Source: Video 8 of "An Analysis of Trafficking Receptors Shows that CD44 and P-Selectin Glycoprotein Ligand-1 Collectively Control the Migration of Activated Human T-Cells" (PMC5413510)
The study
The authors study which surface glycoproteins on activated primary human T-cells act as ligands for E-selectin, an adhesion molecule of inflamed endothelium. They reduce candidate ligands (CD44, PSGL-1, CD43), alone or combined, with siRNA and perfuse the cells through a parallel plate flow chamber.

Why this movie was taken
It is the CD43 siRNA condition; companion movies show scrambled control and other knockdowns. T-cells, treated with bromelain before transfection and used 24 h after it, are perfused in calcium-containing buffer over a confluent monolayer of CHO cells expressing E-selectin (CHO-E). Single panel, transmitted light, no fluorescent marker mentioned; the monolayer fills the field. The methods give shear stress of 0.3 dyn/cm² for 2 min, then steps every 30 s from 1 to 5 dyn/cm². Recorded at 1 frame/s, displayed at 5 frames/s. No clock, scale bar or shear label is visible in the two frames seen; which shear steps the file covers is unsure.

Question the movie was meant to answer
How do T-cells with reduced CD43 interact with the E-selectin-expressing monolayer under flow as shear stress changes?

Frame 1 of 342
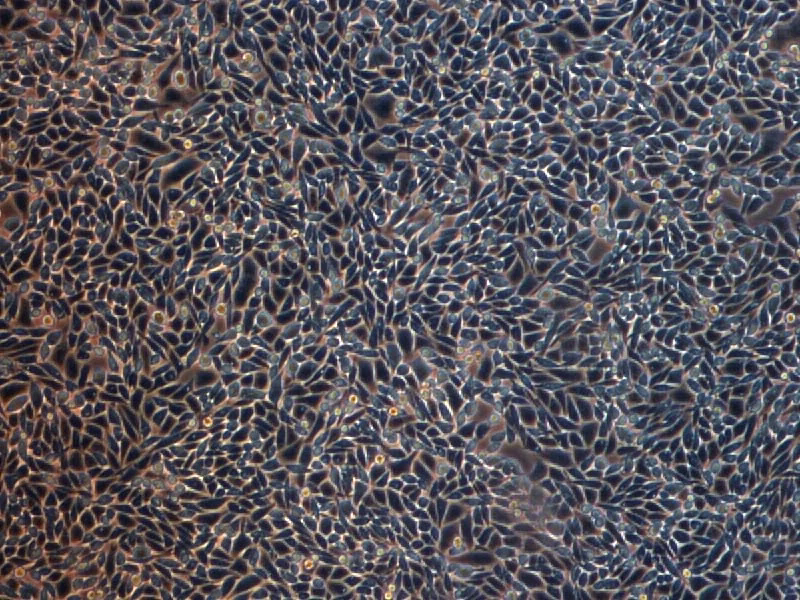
The system is a stripped-down version of inflamed endothelium: a CHO cell layer displaying E-selectin, over which activated human T-cells are to be carried by flow. E-selectin's calcium-dependent lectin domain binds sialylated, fucosylated glycans such as sLeX, which T-cells carry on PSGL-1, CD43 and CD44. These bonds form and break quickly, so a cell pushed by shear is captured and then rolls, making new bonds at its front as rear ones release. Bromelain was probably meant to strip existing ligands so that siRNA could block CD43's replacement; the stripping may be incomplete, since in neutrophils bromelain left PSGL-1's E-selectin-binding region intact [PMC3823987]. The test is whether the remaining ligands still capture T-cells and hold them as shear rises.

At this moment the CHO cells form a nearly continuous sheet of tightly packed, spindle-shaped and polygonal cells with only small gaps, so most of the floor can offer E-selectin. Scattered over it, mostly singly, are small, round, phase-bright cells. Some are probably T-cells at or near the surface, but rounded, dividing or dying CHO cells look similar. One still frame cannot separate rolling, firmly held and passing cells, or show whether flow has begun. Movement in later frames should: rolling T-cells would travel slowly and persistently, whereas CHO cells would stay put.

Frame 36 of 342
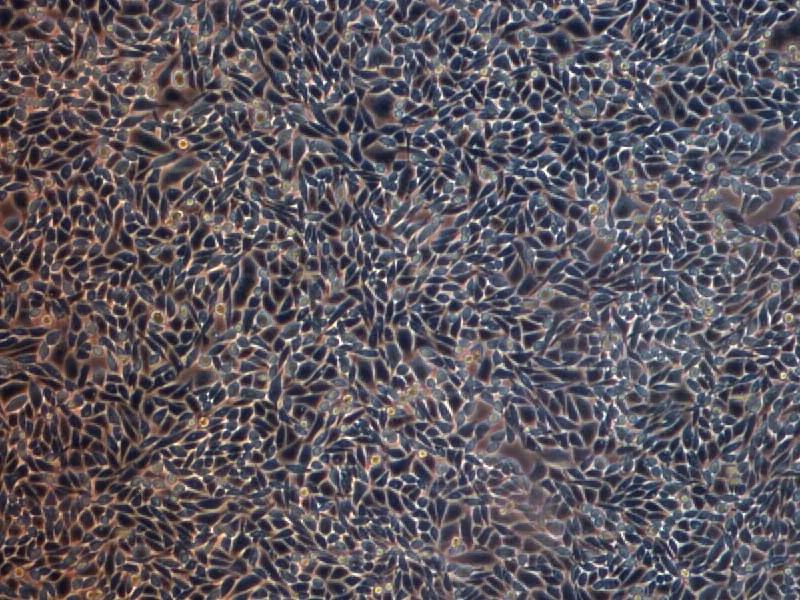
The stream of T-cells reaches the CHO-E layer only at the end of this interval; before that the chamber is almost still. In the first 4 or 5 s some round cells jostle, one shifting nearly half a diameter, and a few bright cells disappear, as if a weak residual flow were dying away. From about 6 to 35 s the round cells followed move no more than about a fifth of a diameter and no suspended cell crosses the field. E-selectin bonds are hardly loaded in such fluid, so a cell that stays put may be a firmly held T-cell, one that merely settled, or a rounded CHO cell.

Then, within one frame at 36 s, more than 20 flow-aligned streaks appear together. Each is probably a T-cell carried too fast to be resolved, so it is not braked by E-selectin. The illumination and monolayer shift slightly in the same frame, so the first part of the perfusion may be missing from the recording. Capture from flow can be judged only from here on.

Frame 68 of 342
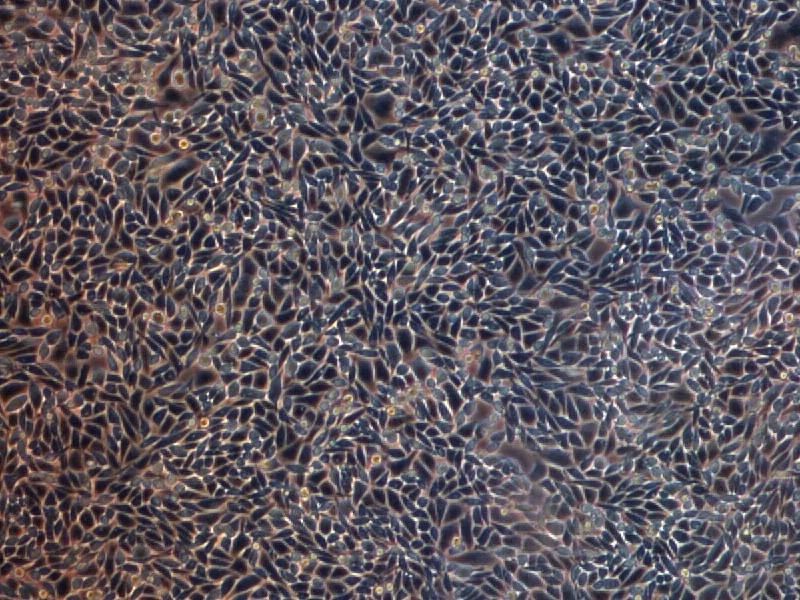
T-cells now stream over the CHO-E layer, and E-selectin brakes a small fraction of them. Some 20 to 30 cells per frame cross as flow-aligned streaks, too fast to be bonded, while slow or held newcomers build up to roughly 30 by the end. Capture is therefore from flow, and settling in still fluid no longer explains the arrivals.

One bright cell appears beside a stationary round cell about 11 s before the end and moves steadily away, by about one cell diameter. If it is about 10 µm across, that is roughly 1 µm/s, far slower than the streaming cells. Another newcomer shifts the same way late on, somewhat faster. The CHO cells do not shift, so the monolayer itself is not drifting.

The rolling cell advances as rear bonds break and new ones form ahead, probably through PSGL-1, CD44 and any residual CD43. One round cell held at the start is gone within about 10 s, so some attachments are short-lived or the cell rolled on.

Many round cells stay exactly in place, and are more likely rounded CHO cells or firmly held T-cells. Mass detachment is absent, so nothing yet suggests a shear step.

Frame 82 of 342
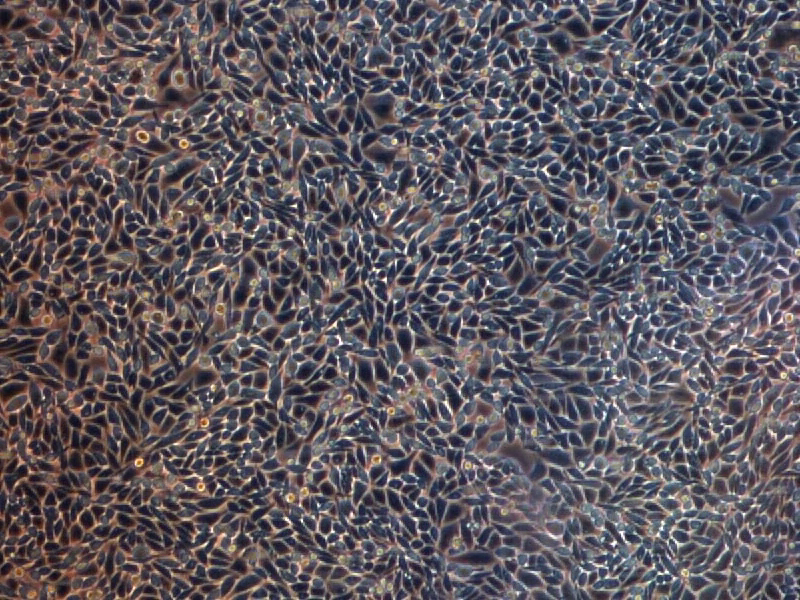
The CHO-E layer is still capturing T-cells from flow, and arrivals now show the braking expected of E-selectin bonds. One bright cell arrives about halfway through the interval, moves roughly one cell diameter in the next few seconds, then nearly stops. The first bonds probably slow it, and more form as microvilli meet E-selectin until bond formation nearly balances breakage. A second newcomer settles beside a stationary round cell, slips about a diameter and stays. A third arrives nearby and barely moves.

The roller noted earlier has apparently continued the same way, by about another diameter in 14 s, or roughly 1 µm/s if cells are about 10 µm wide. Arrivals that stay seem to outnumber losses, and there is no mass detachment, so shear is probably still in the low capture step.

CD43-reduced T-cells can therefore still tether, probably through PSGL-1, CD44 or residual CD43. Without the control, this cannot show whether capture is weakened.

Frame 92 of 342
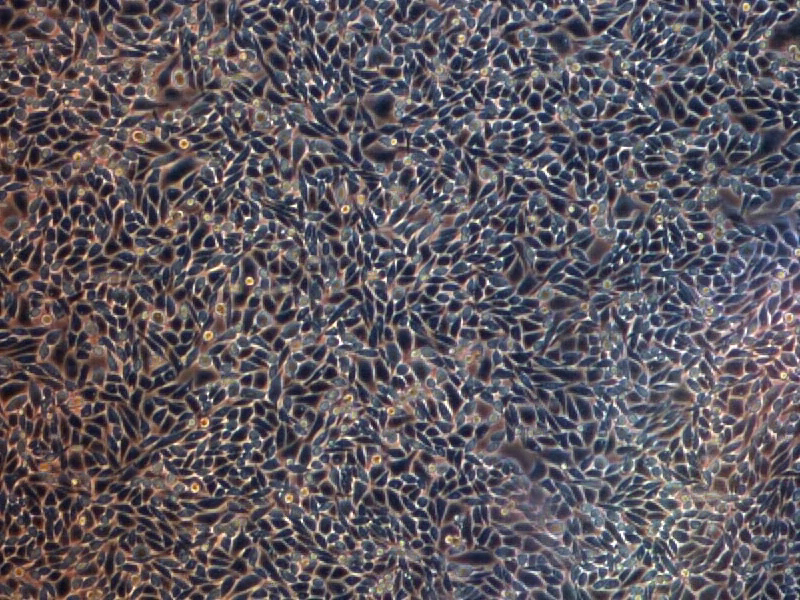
T-cell rolling on E-selectin is now clearly uneven, with slow phases broken by a jump. One bright cell creeps for about 3 s, then lies three to four cell diameters downstream within the next 2 s, creeps again, and has left that spot by the end. Probably its last few bonds break together, flow carries it close to the surface, and new tethers catch it. A different cell taking its place cannot be fully excluded. Its neighbour creeps less than one diameter without jumping, so this looks like chance bond failure or local differences in ligand or E-selectin, rather than a shear step.

Capture continues. Two newcomers upstream of this pair barely move once they arrive, while others keep sliding the same way, one by about a diameter in 8 s. With CD43 targeted, T-cells therefore still span near-arrest, slow rolling and intermittent release, probably using PSGL-1, CD44 or residual CD43.

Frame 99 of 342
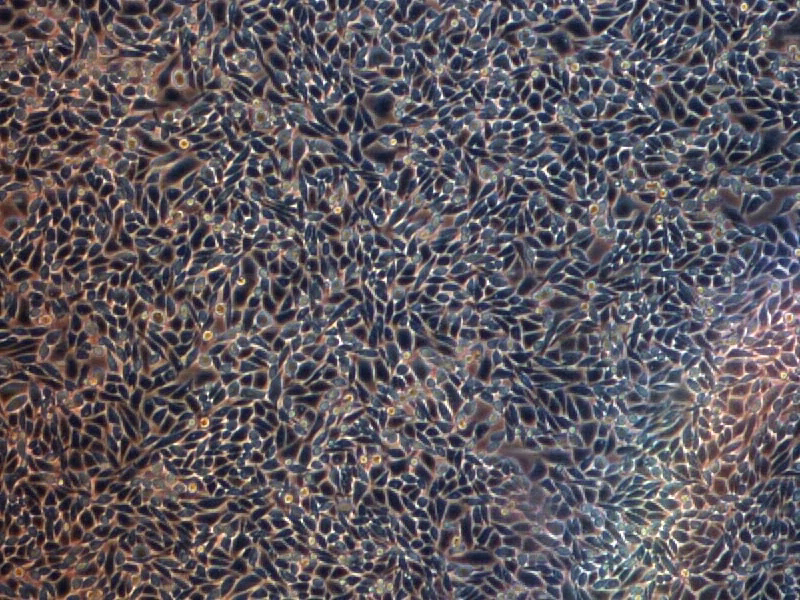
E-selectin is accumulating T-cells: newcomers become held faster than held cells leave, and those held mostly roll very slowly. The cells followed average only about 0.3 µm/s if they are 10 µm wide, and most are nearly still. Two bright cells are faster, each creeping about one diameter in 7 s, near 1.4 µm/s. At least one covers most of that in about 2 s and then slows, as expected if a few bonds fail and the cell slips until new ones take the load. A newcomer farther upstream slides about a diameter in roughly 4 s, probably because it has fewer bonds.

Late in the interval, a cell comes to rest just downstream of a stationary round cell. Other cells cross as streaks or show up for only a frame or so, without a lasting tether. A larger round cell, the roller followed since its capture, slips off its spot in about a second near mid-interval but stays attached and creeps on, so this is a bond slip and not a loss.

Most held cells remain, and nothing indicates a shear step.

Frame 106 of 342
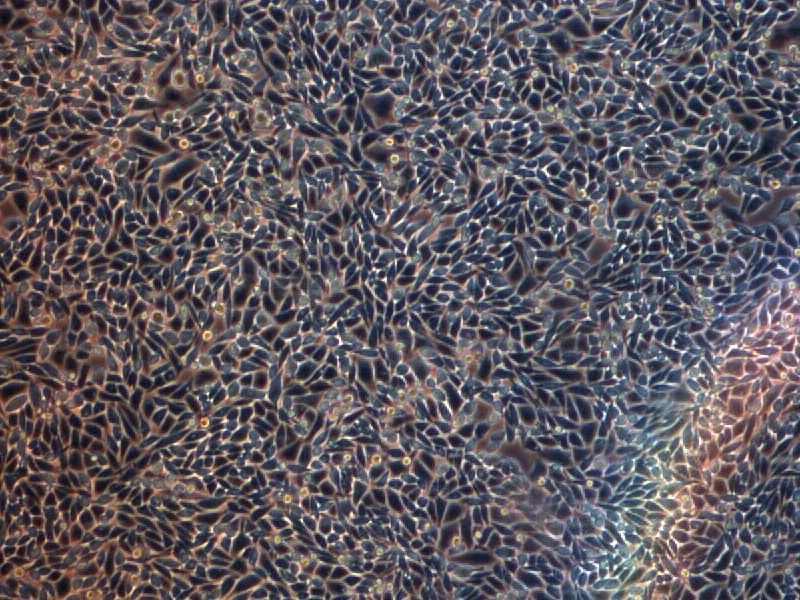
The T-cells' bonds with E-selectin are giving way in some cells while holding in others. One bright cell hardly moves for about 4 s, then slips more than a cell diameter. A second later a similar cell lies several diameters downstream, and by the end it too is gone. If this is one cell, its last few tethers probably shared the load and failed in quick succession, each break adding force to the rest.

Another bright cell advances a little over two diameters in 7 s, roughly 3 µm/s if cells are about 10 µm wide, somewhat faster than the earlier rollers but still clearly braked.

Capture continues upstream: late arrivals stop beside cells already held, and one scarcely shifts over its first couple of seconds. Several bright cells stay fixed throughout. Such mixed behaviour favours differences in bond number between cells over a shear step, which should load all of them together.

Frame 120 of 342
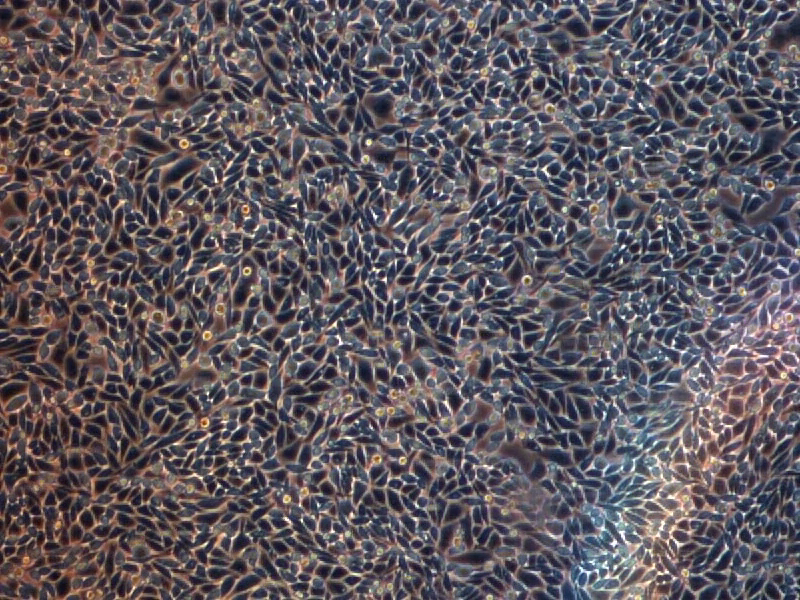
The T-cells are still being captured by E-selectin, and one newcomer shows the braking especially clearly. It slides about one diameter in its first 2 s, then only about another over the next 7 s, and is nearly still by the end. That probably reflects recruitment of further bonds after the first tether. Two other arrivals nearby creep a fraction of a diameter or stay put. A bright cell upstream of them is gone from its spot within about 3 s, so not every tether is consolidated.

The neighbouring pair followed earlier advances two to three diameters in 14 s, roughly 2 µm/s if cells are about 10 µm wide. At least one goes in steps, with pauses of several seconds, as expected when a few bonds carry the load and fail together.

Several bright cells stay fixed and there is no collective acceleration or detachment, so no shear step is evident. CD43-targeted cells thus still tether and brake, probably through PSGL-1, CD44 or residual CD43.

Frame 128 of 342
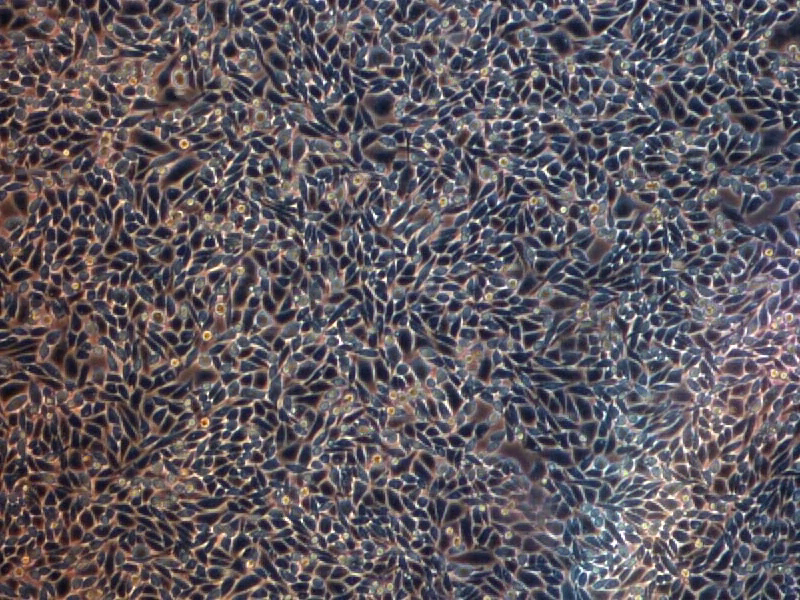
The T-cells' bonds with E-selectin keep rolling slow, with no sign yet of a collective response to greater force. Two bright cells that had been rolling creep only half to one diameter in 8 s, roughly 1 µm/s or less if cells are about 10 µm wide. A third covers about one and a half diameters, near 2 µm/s.

Capture and loss continue side by side. One newcomer, clear from about mid-interval, slides less than a diameter and slows, probably as additional bonds share its load. Another, seen in the last 2 s, still shifts about a diameter in 1 s. Two bright cells lying close together leave their spots within about 3 s, so their tethers probably failed or they slipped downstream.

Followed T-cells together average about 0.4 µm/s, the same as since the stream began, and suspended cells still pass as streaks. The low capture shear has probably not changed; the stream appeared only at 36 s, with its start possibly unrecorded, so the 2 min at 0.3 dyn/cm² should still be running or about to end.

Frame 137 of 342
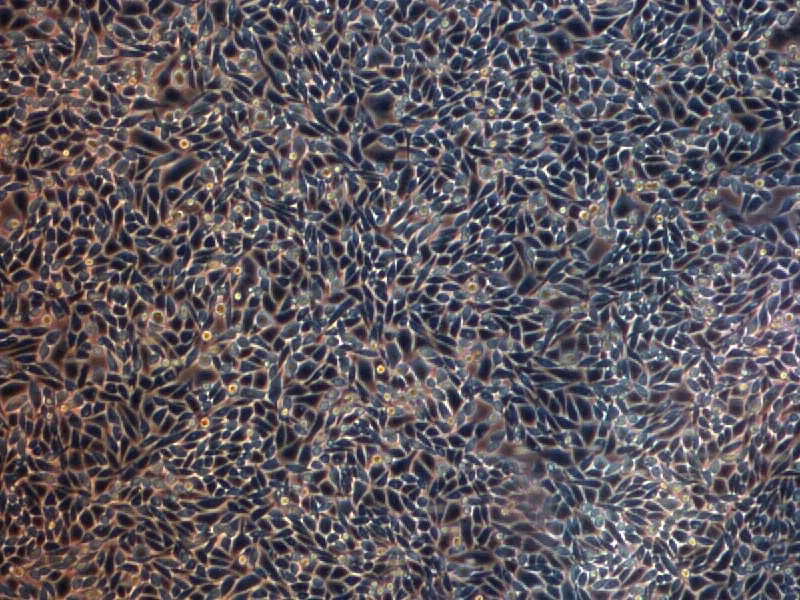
The T-cells still roll on E-selectin through bonds that fail and re-form, at the slow pace of the low capture shear. Followed cells average about 0.4 µm/s if they are 10 µm wide, as in previous intervals. Around that mean they vary: one bright cell moves about two diameters in some 6 s, roughly 3 µm/s, two others creep about one diameter in 9 s, and several stay fixed. One cell settles beside a held cell and then barely shifts over about 3 s, probably because several bonds share its load.

Other cells pass as brief, flow-aligned streaks without a lasting tether. They have done so since the stream began and are no longer or more frequent now, so they do not signal rising shear; they are the supply from which cells are caught. A downstream pair has left its spots, while several bright cells appear only in the last 2 s, too recently to call captured.

Losses remain individual, with no step. CD43-targeted cells still tether, probably through PSGL-1, CD44 or residual CD43.

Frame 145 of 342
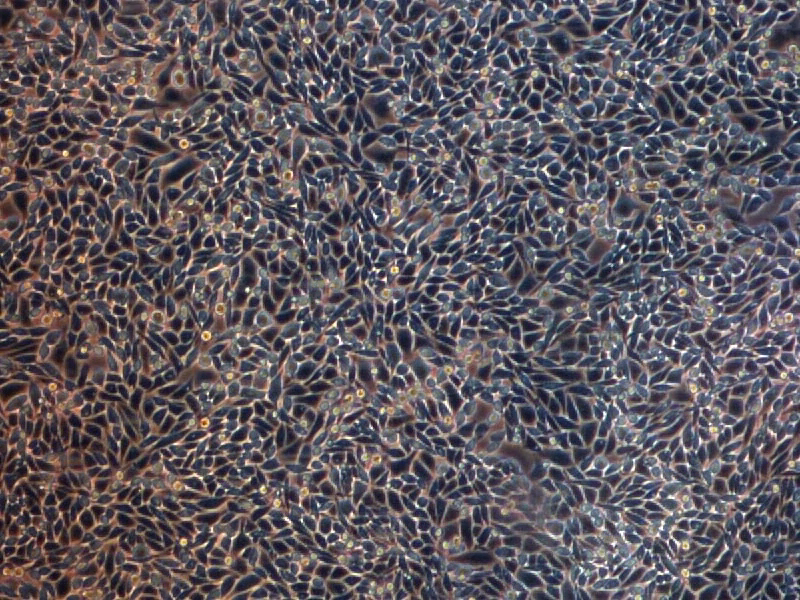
The T-cells' bonds to E-selectin come under greater load from about 139 to 141 s, when rolling speeds up across the field. The average over followed cells rises from about 0.4 to 0.65 µm/s if cells are 10 µm wide, and about half of those followed through the change accelerate, against roughly one in seven that slow. A shared change fits the first shear step, from 0.3 to 1 dyn/cm²; in the scrambled-control movie a similar rise comes 120 s after streaming starts, so some of the perfusion before 36 s is probably missing here.

Much of the extra travel comes as lurches. One bright cell barely moves for about 7 s, then shifts more than half a diameter in the last second. Another stays put for about 3 s and then moves about one diameter. A third slips a similar distance within 2 s and is braked again, probably as fresh bonds take the load.

Some cells leave, but many stay nearly fixed and there is no mass detachment. Bonds therefore break more often under the added force, yet are replaced fast enough to keep most CD43-targeted cells rolling.

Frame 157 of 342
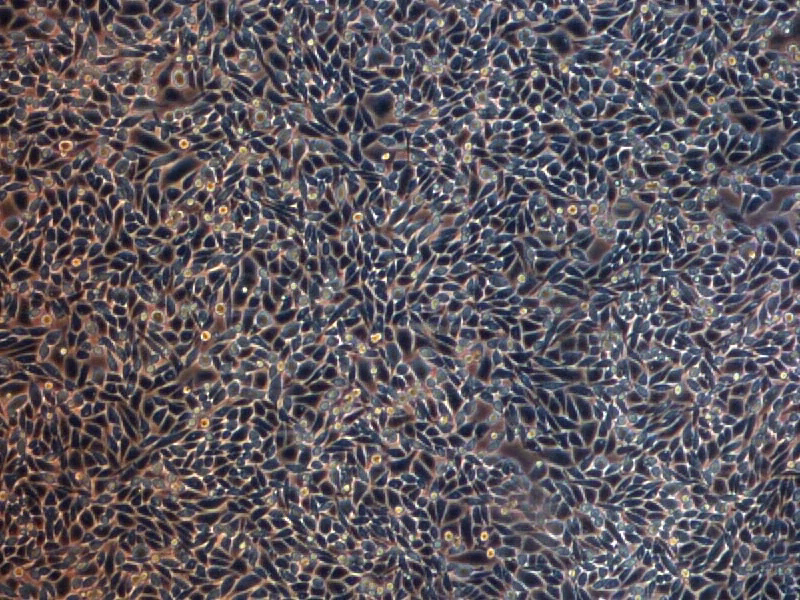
Many of the T-cells are re-braking under the probable new load: average rolling stays near 0.6 µm/s if cells are 10 µm wide, above the earlier level, but cells followed through about 150 s tend to slow a little. E-selectin still catches newcomers from the streaming supply. The clearest, larger than most, arrives within the first 4 s, then slides in shrinking steps, most of a diameter over 2 s but only a small fraction of one per 2 s by the end. That deceleration fits a cell recruiting bonds faster than it loses them. A nearby bright cell creeps about half a diameter over the full 12 s, and two cells side by side, caught by about 8 s, barely move afterwards.

Not every tether is consolidated. One bright cell is gone within about 2 s, and another, seen slipping mid-interval, has left its spot by the end. A few bright cells appear only at the close, too recent to judge.

Continued capture and braking show that the force is still within what the remaining ligands can bear. Cells that never shift are weak evidence, since some may be rounded CHO cells.

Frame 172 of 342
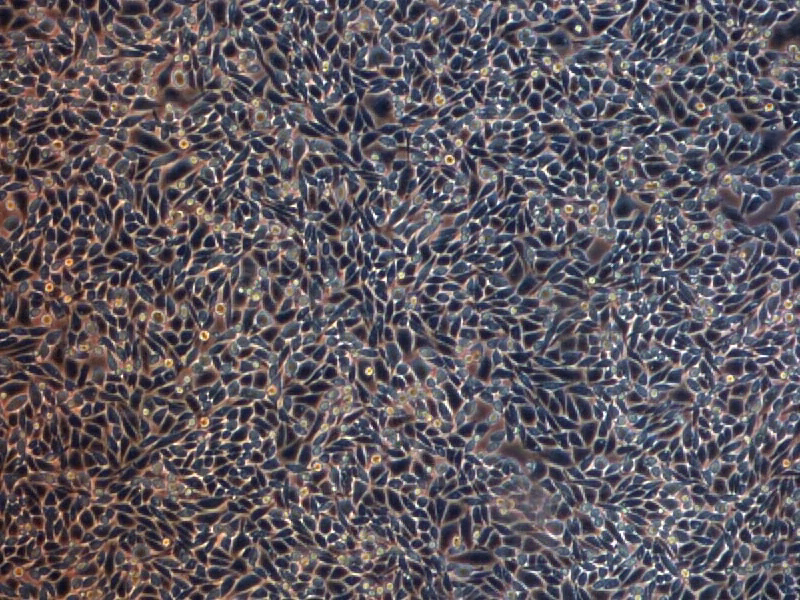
Rolling T-cells speed up together again at about 168 to 172 s, as expected of a second shear step some 30 s after the first. The average over followed cells rises from just under 0.6 to about 0.8 µm/s if cells are 10 µm wide, and roughly 60% of those followed through it go faster. The passing streaks thin out at the same time, from about 20 to 13 per frame, perhaps because faster free cells blur too faintly to show or because fewer are supplied.

Single cells show what the load does. One bright mid-field cell slides about three diameters in 5 s and has left by 8 s. Upstream, a round cell, probably the same one each time, covers about six diameters in 5 s, then stops for the last 5 s, the pause probably marking recruitment of new bonds.

A group of three bright cells largely disperses, while another cell creeps less than a diameter in 15 s and several stay fixed. Differing bond numbers explain that spread, but not the shared rise. There is no mass detachment, so CD43-targeted cells still have working ligands, probably PSGL-1, CD44 or residual CD43.

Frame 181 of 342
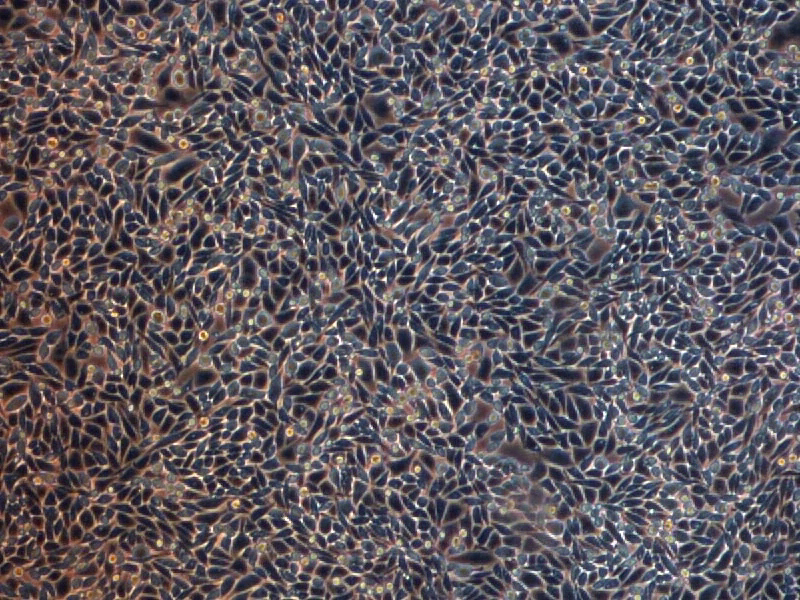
The T-cells' E-selectin bonds are taking up the added load: after the shared acceleration, average rolling eases back from about 0.8 toward 0.65 µm/s if cells are 10 µm wide. Within that mean, braking ranges from near-arrest to several microns per second. One bright cell rolls about three diameters in 6 s, near 5 µm/s, and slows slightly toward the end. A neighbour covers about one and a half diameters in the last 4 s, while two cells beside each other creep only about a diameter in 6 to 9 s. Under roughly the same local flow, that spread probably reflects how many bonds each cell has engaged.

Other bright cells are weakly tethered or untethered. Several are seen at a spot for only one frame, including one beside a firmly held cell that gains no lasting hold there. Streaking cells are now fewer than ten per frame.

Slow creepers do not argue against higher shear; well-bonded cells can stay slow under it. With CD43 targeted, the working ligands, probably PSGL-1, CD44 or residual CD43, still support rolling.

